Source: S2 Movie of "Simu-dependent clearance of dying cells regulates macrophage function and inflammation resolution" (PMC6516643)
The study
The authors use living Drosophila embryos to ask how contact with apoptotic cells affects the behaviour of macrophages (plasmatocytes), including their developmental migration and responses to wounds. They use mutants for simu, which encodes a receptor for apoptotic cell clearance on macrophages and glia.

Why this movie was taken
To view developmental dispersal across whole embryos, from stage 12 onwards. Lightsheet time-lapse, shown in greyscale. Upper embryo: control (w;;crq-GAL4,UAS-red stinger). Lower embryo: simu mutant (w;simu2;crq-GAL4,UAS-red stinger). Red stinger is a red fluorescent protein marking macrophage nuclei, driven by crq-GAL4. Both are lateral views in the same orientation: anterior left, posterior right, ventral up, dorsal down. Opening labels: ant, anterior; post, posterior; hm, head mesoderm; vnc, ventral nerve cord; as, amnioserosa; gb, germ band; vm, vitelline membrane (green outline). The printed clock reads 90.6 min in the last frame. Scale bar 50 µm.

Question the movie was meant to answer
How do macrophages spread through the whole embryo over time, and how does this compare between control and simu mutant embryos?

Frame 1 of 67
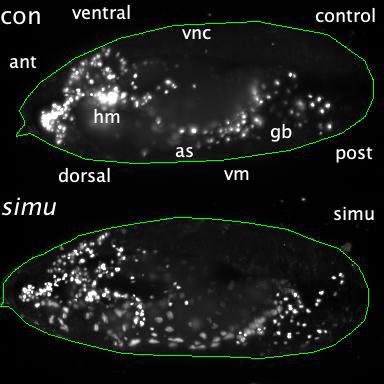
Plasmatocytes, the macrophages of the fly embryo, are at an early point in their dispersal, marked one nucleus at a time by red stinger under crq-GAL4. In work on other embryos, these cells arise in the head mesoderm and spread along set routes: some enter the tail end of the extended germ band and are carried posteriorly as it retracts, while others move along the ventral nerve cord from the front and later from the back. Pvf ligands help guide them, and they engulf apoptotic cells as they travel. Simu helps macrophages and glia clear those corpses, so the mutant tests whether a build-up of uncleared dying cells alters dispersal.

Both embryos have seeded the two ends but not the middle. Macrophages crowd the head mesoderm, so tightly in the control that nuclei merge, and a second population occupies the germ band. Only a few scattered cells lie between them, and most of the ventral nerve cord is still empty, with leading cells just reaching its anterior end. The simu macrophages have therefore reached the germ band too. The larger, dimmer, often elongated nuclei along the simu dorsal side are probably amnioserosa cells expressing the driver, and should not be counted as macrophages. Small differences in stage or tilt could also affect the comparison.

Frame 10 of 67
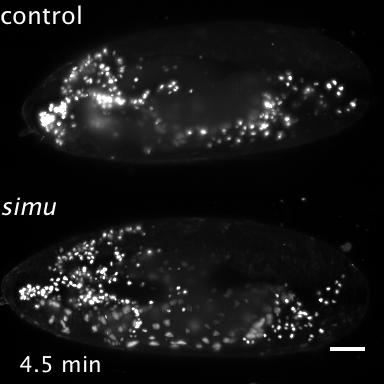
Germ band retraction is now carrying the control's posterior macrophages. A loose cluster near the tail moved posteriorly and ventrally while largely keeping its arrangement, and nuclei beside the amnioserosa shifted back too. The tail cells covered roughly 30–45 µm in 4.5 min, faster than the few micrometres per minute usual for crawling plasmatocytes, and moved together, so the tissue under them is probably doing most of the work. Macrophages within the control head barely advanced, and its nerve cord remains almost empty.

In simu, the tail population shifts much less, although the band of probable amnioserosa nuclei ahead of it has moved slightly backward. The clearer change is anterior: a file of macrophages now extends farther along the ventral edge, onto the front of the nerve cord. Part of that gain may be cells rolling into view, as it is quick for crawling. These differences could simply reflect stage, so they do not yet show an effect of simu loss.

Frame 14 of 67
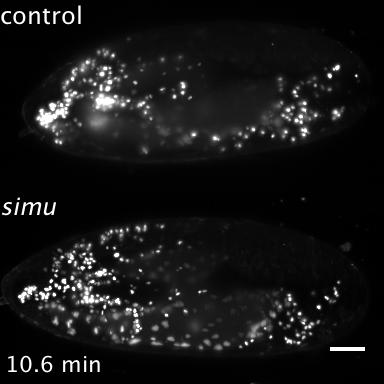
Germ band retraction is still carrying the control's posterior macrophages, and the shift increases toward the tail: about 18 µm for cells along the dorsal edge, 45 µm for the main cluster and 70 µm for one small group behind it. Macrophages at the posterior pole move ventrally, as expected if the tail tissue swings around the pole. The cluster also loosens as it travels, so some crawling is probably layered on the transport. Cells ahead of the control head population advance only about 15 µm in 6 min, a normal crawling pace.

In simu, tail macrophages rearrange but barely move posteriorly. The control cluster now lies about as far back as theirs, suggesting that the simu embryo began further through retraction, which could also explain its anterior lead. That lead grows: the ventral file thins into a more advanced line, with its foremost nucleus about 30 µm ahead, and a second, deeper row forms an arc beside it. Simu-deficient macrophages can therefore still migrate, though a matched comparison needs embryos of equal stage.

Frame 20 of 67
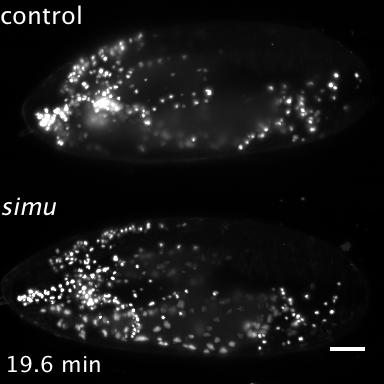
Crawling by the macrophages now accounts for more of the spread in the control, as transport by the germ band slows. Its main tail cluster moves only about 5–15 µm posteriorly in 9 min, while nuclei along the dorsal edge of the retracting tissue still move about 35 µm and line up in an oblique file, probably following the germ band's border with the amnioserosa.

At the front, control macrophages finally form a file along the ventral edge, filling in behind a leading nucleus that moves about 2 µm/min. Farther dorsally, a small flank group moves about 35 µm back, and cells behind it string out from the head cluster into a loose line. This looks like a lateral route opening alongside the nerve cord route.

In simu, the lateral leader advances only about 15 µm. The ventral file first falls back by 10–25 µm, around 14–17 min, then recovers its earlier position, and a dim nucleus shows about 30 µm ahead at the end. Cells may be turning back, or slipping out of view at the embryo's edge. Tail cells spread apart with little net movement. The mutant keeps its ventral lead without a faster front, which again favours a stage difference. Midventral nerve cord remains empty in both.

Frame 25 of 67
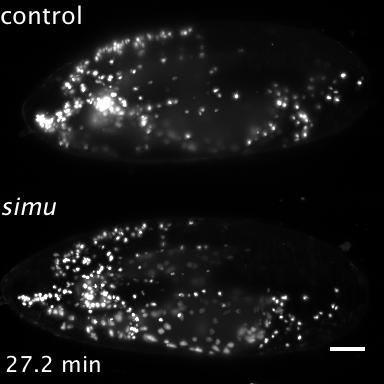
Control macrophages now extend along the ventral nerve cord about as far as the simu cells. The front of their ventral file shifts about 70 µm in 7.6 min, but most of that comes in the first 3 min, too fast for crawling, so slight rolling of the embryo has probably brought cells into view. It then advances at about 3–4 µm/min, consistent with migration. The lateral route also extends, its bright leading cell moving steadily about 40 µm posteriorly, while the control's tail cells make only small shifts as transport by the germ band wanes.

In simu, the ventral leader gains only about 10 µm and the file behind it loosens and widens; a flank chain still advances roughly 25 µm. Near the front of both files, a short row of nuclei now points dorsally, perhaps cells leaving the ventral route along a segmental path. The mutant's earlier ventral lead has largely gone, but the control's jump makes this weak evidence for slower simu migration. The middle nerve cord remains empty in both.

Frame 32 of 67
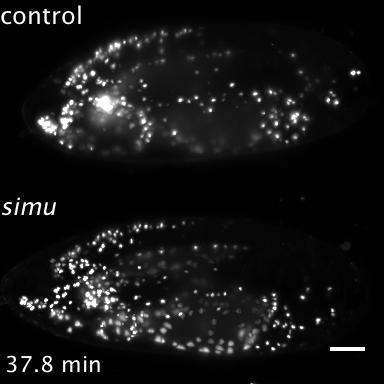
Macrophages have now nearly closed the gap along the flank, joining the head and germ band populations. In the control, the lateral leader advances about 25–30 µm, or 2.5 µm/min, a normal crawling pace, and gaps along the route are small from about 32 min, so the chain already meets nuclei at the front of the tail group. The simu chain moves a similar distance but stays about 35 µm short, so its lateral migration is not obviously impaired.

The ventral leaders make almost no net progress in either embryo. Deeper rows, probably along the inner face of the nerve cord, extend instead. The control's row advances by about 35 µm, while in simu cells close up by about 25 µm behind a front that barely shifts. The short dorsally pointing rows are rearranging, and may be cells crossing between the two faces. The shared pause on the outer face argues against a simu-specific delay there.

At the tail, the control's dorsal-edge file retracts into a more evenly spaced cluster, consistent with the end of germ band transport and local dispersal. A few dim nuclei lie farther ventrally, perhaps beginning the nerve cord's posterior route. Its middle remains largely empty.

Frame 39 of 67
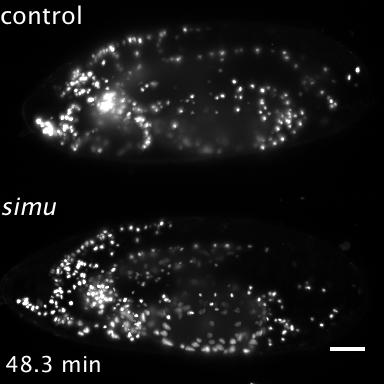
Macrophages in the control have now bridged the middle of the nerve cord from both ends. The deep row, probably on the cord's inner face, extends about 40 µm posteriorly (near 4 µm/min) and becomes a spaced line, while a few nuclei from the tail side shift forward about 10 µm to meet it. This supports the earlier hint of a posterior route. The simu deep row also advances, by about 30 µm, but thins to isolated cells and still leaves a gap before the tail. One embryo of each genotype cannot show whether this is slower migration or a difference in stage or tilt.

The outer ventral files make no progress: both thin out, and the simu front falls back. Some cells may have moved inward, or rolled out of view.

Along the flank, simu macrophages now reach the tail group, closing their earlier gap. The control chain, already joined, breaks into small groups, and its tail cells spread into an arc, consistent with local dispersal replacing directional advance.

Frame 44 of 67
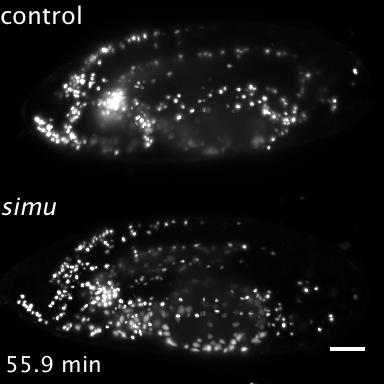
Control macrophages are consolidating their connections rather than opening new territory. The small flank groups rejoin as a nearly continuous, zigzag chain from head to tail, and the arc of tail cells folds into an oblique band continuous with it. The earlier break in that chain was therefore temporary, as individual cells drifted along a route already occupied. The deep nerve cord row keeps its span, and its posterior end now nears a short file of tail cells, strengthening the case that the two populations meet there.

In simu, outer ventral migration resumes after its pause. The main file extends about 20–30 µm (roughly 3–4 µm/min) as its nuclei space out; dim nuclei farther ahead may have rolled into view. Its deep row barely lengthens and still leaves a gap, while flank cells spread into two loose rows. At least some simu-deficient macrophages can thus crawl at a normal pace, so the remaining gap does not point to a complete block of motility, though a modest slowing would be hard to see here.

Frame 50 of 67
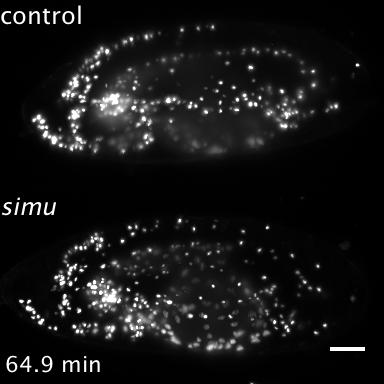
Macrophages are now closing the last large gap along the simu nerve cord, while the control's posterior connection becomes continuous. In simu, scattered nuclei occupy the formerly empty stretch between the deep row and the tail, and some tail cells shift ventrally and forward into an oblique file. Cells probably enter from both ends, giving simu a sparser version of the bridge the control made earlier. The simu macrophages can therefore populate this region; the delay could still reflect stage or tilt.

In the control, the deep row curves around the cord's posterior end to join the tail cells, supporting the inferred meeting of the two populations. The front half of its flank chain straightens from a zigzag into a line, as cells rearrange along an occupied route.

Outer ventral files reach roughly 40–50 µm farther in both embryos, but largely through cells coming into view. The control's foremost nucleus brightens from a faint spot between 57.4 and 60.4 min and then barely moves. The simu one appears in the same way between 63.4 and 64.9 min, while the cell behind it has gained under 10 µm. They may have rolled into view or moved out from the midline, so these gains overstate crawling speed.

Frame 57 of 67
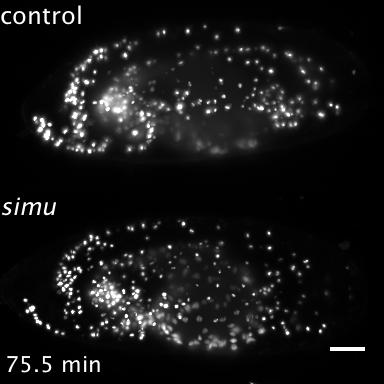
Macrophages now seem to be shifting from following narrow routes to spreading out from them. The control flank chain, recently straight, breaks into a cluster at its front and loosely spaced cells behind, with nuclei moving to either side. The row around the cord's posterior end thickens into roughly two, and tail cells spread into a rounded patch. Similar spacing-out occurs in other embryos, where contact repulsion between macrophages contributes, though nuclei alone cannot show those contacts.

In the control head, macrophages extend a dorsal file about 30 µm posteriorly while the arc behind sends cells toward it, narrowing the gap. The outer ventral front gains about 35 µm, but mostly in one 3 min step, so another cell may have surfaced.

Simu macrophages in the head spread from clumps into a more even field, while their ventral leaders hardly advance and the posterior cord remains sparsely populated. Local redistribution therefore continues without simu; whether that sparseness reflects its loss remains unresolved.

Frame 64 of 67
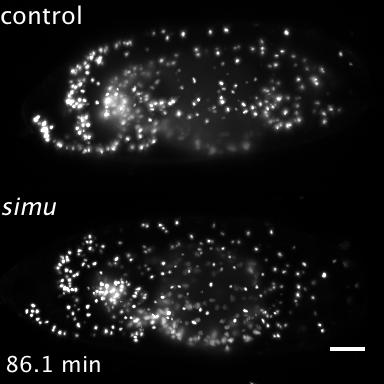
Macrophages in the control are now filling in between routes more than extending them. The dense flank cluster behind the head loosens and its nuclei spread ventrally and posteriorly, so the chain becomes a scattered band leading into the tail group. The cells repeatedly gather and separate on the way, which fits short, local moves with changing direction better than steady migration. Contact repulsion could contribute.

The control's outer ventral surface is the exception. A faint nucleus brightens there between 75.5 and 78.5 min, about 65 µm beyond the previous leader, and another appears near the posterior pole. Both then hardly move, so they probably came into view from the midline or the far side. In other embryos, macrophages leave the midline sideways for the edges of the cord [PMC4194352], which would look like this. The simu ventral front stays nearly still.

In the head, control macrophages narrow the remaining gap between the arc and the dorsal file, mostly in the last 3–5 min. Tail cells surround a clearer centre, perhaps skirting an internal organ.

Simu macrophages also even out. Nuclei enter the sparse stretch of the deep nerve cord row, making its bridge to the tail more complete, so the earlier gap was at least partly a delay. The mutant thus reaches a broadly similar distribution, although subtler differences in speed or cell number cannot be judged from this pair.

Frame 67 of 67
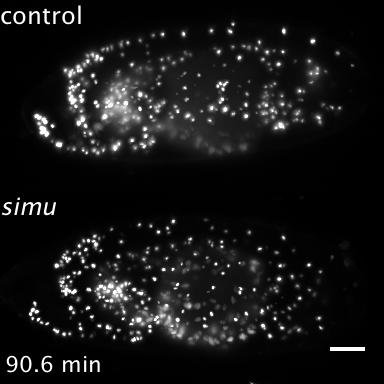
Macrophages end the recording still mobile but largely redistributing along occupied routes. In the control, cells filling in behind the outer ventral leaders now link the head to the front of the nerve cord file, and the deep row gains nuclei in its middle stretch. A new nucleus in the outer file's posterior gap brightens between 87.6 and 89.1 min, so it probably surfaced or rolled into view. The flank chain's tip breaks into single cells, while others gather at mid-flank. Tail cells also close in on their clearer centre, which weakens my suggestion that they were skirting a stable organ.

In simu, the foremost outer ventral macrophage, almost still for the previous 20 min, now moves about 17 µm posteriorly, near 4 µm/min. It stays visible throughout, so this looks like real crawling. Cells also extend the ventral part of the head arc while a small break opens farther dorsally. Both embryos are now populated end to end, so Simu is not required for gross dispersal. Unequal starting stages and one embryo each leave open subtler effects on speed, and uncleared corpses are unlabelled here.

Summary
Plasmatocytes disperse by combining transport in moving tissue with their own crawling. At 0 min they crowd the head mesoderm and germ band, leaving most of the nerve cord empty. Until about 11 min, the retracting germ band sweeps the control's main tail cluster about 75 µm posteriorly, whereas the simu tail cells move less than 10 µm, suggesting that this embryo started further through retraction. By 19.6 min crawling contributes more, with macrophages filing along the ventral edge and flank at about 2–4 µm/min. The control's flank route joins head to tail by about 32 min, simu's by about 41 min. The control's deep nerve cord row is bridged at 48.3 min; simu's fills more sparsely from 64.9 min. Macrophages then move off these narrow routes, and by 90.6 min they are spread from head to tail in both embryos. Other work implicates Pvf guidance [PMC4194352] and contact repulsion [PMC4398973] in this sequence, but neither is visible here. Many abrupt gains along the ventral edge, in both embryos, are nuclei that brighten in place, probably by rolling into view or moving out from the midline.

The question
The movie answers partly. It clearly shows how macrophages spread: two end populations (frame 1), tissue transport (frames 10–14), ventral and flank routes (frames 20–32), nerve cord bridging (frames 39–50), then filling in (frames 57–67). Simu mutants use the same routes and reach a broadly similar distribution, so Simu is not needed for gross dispersal. Simu's flank and deep row nevertheless joined later despite its apparent head start, and compact trunk nuclei moved slightly more slowly (medians about 2.0–2.2 µm/min, against 2.2–2.8 in the control), though amnioserosa nuclei may dilute the simu value. A mild delay is therefore possible. One embryo per genotype, unequal stages and rolling prevent a firm comparison. Apoptotic cells are unlabelled here. In the study's companion ventral-view movie that labels them, macrophages occupy the length of the control midline by about 65–80 min but the simu midline only by about 150 min, amid many uncleared corpses; that is again one embryo each. A later paper describes developmental dispersal as impaired in simu mutants [PMC7428013].

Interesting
1. Outer ventral files pause in both embryos from about 27 to 48 min while deeper rows extend. In other work, the epidermis and nerve cord separate as these macrophages advance, and dispersal suffers when they do not [PMC4194352], so the cells may be waiting for space. Confidence is low to moderate, because rolling could mimic a pause. Track macrophages in 3D with both tissues labelled.

2. The control flank chain joins, breaks and rejoins between about 32 and 75 min. Repulsion after contact, or cells pausing at local attractants or corpses, could cause this. The rearrangement is clear but its cause is uncertain. Image cell membranes with an apoptosis reporter, and test whether cells reverse after contact.

3. Large nuclei, probably amnioserosa, are brighter and sharper along the simu dorsal side than in control, and gather more tightly by 90.6 min. Nuclei are sharper across the simu embryo generally, so focus, tilt or stage most likely explains the brightness; the gathering may reflect tissue contraction. Confidence is low that it involves simu. Co-label amnioserosa in several stage-matched embryos, and compare driver activity.

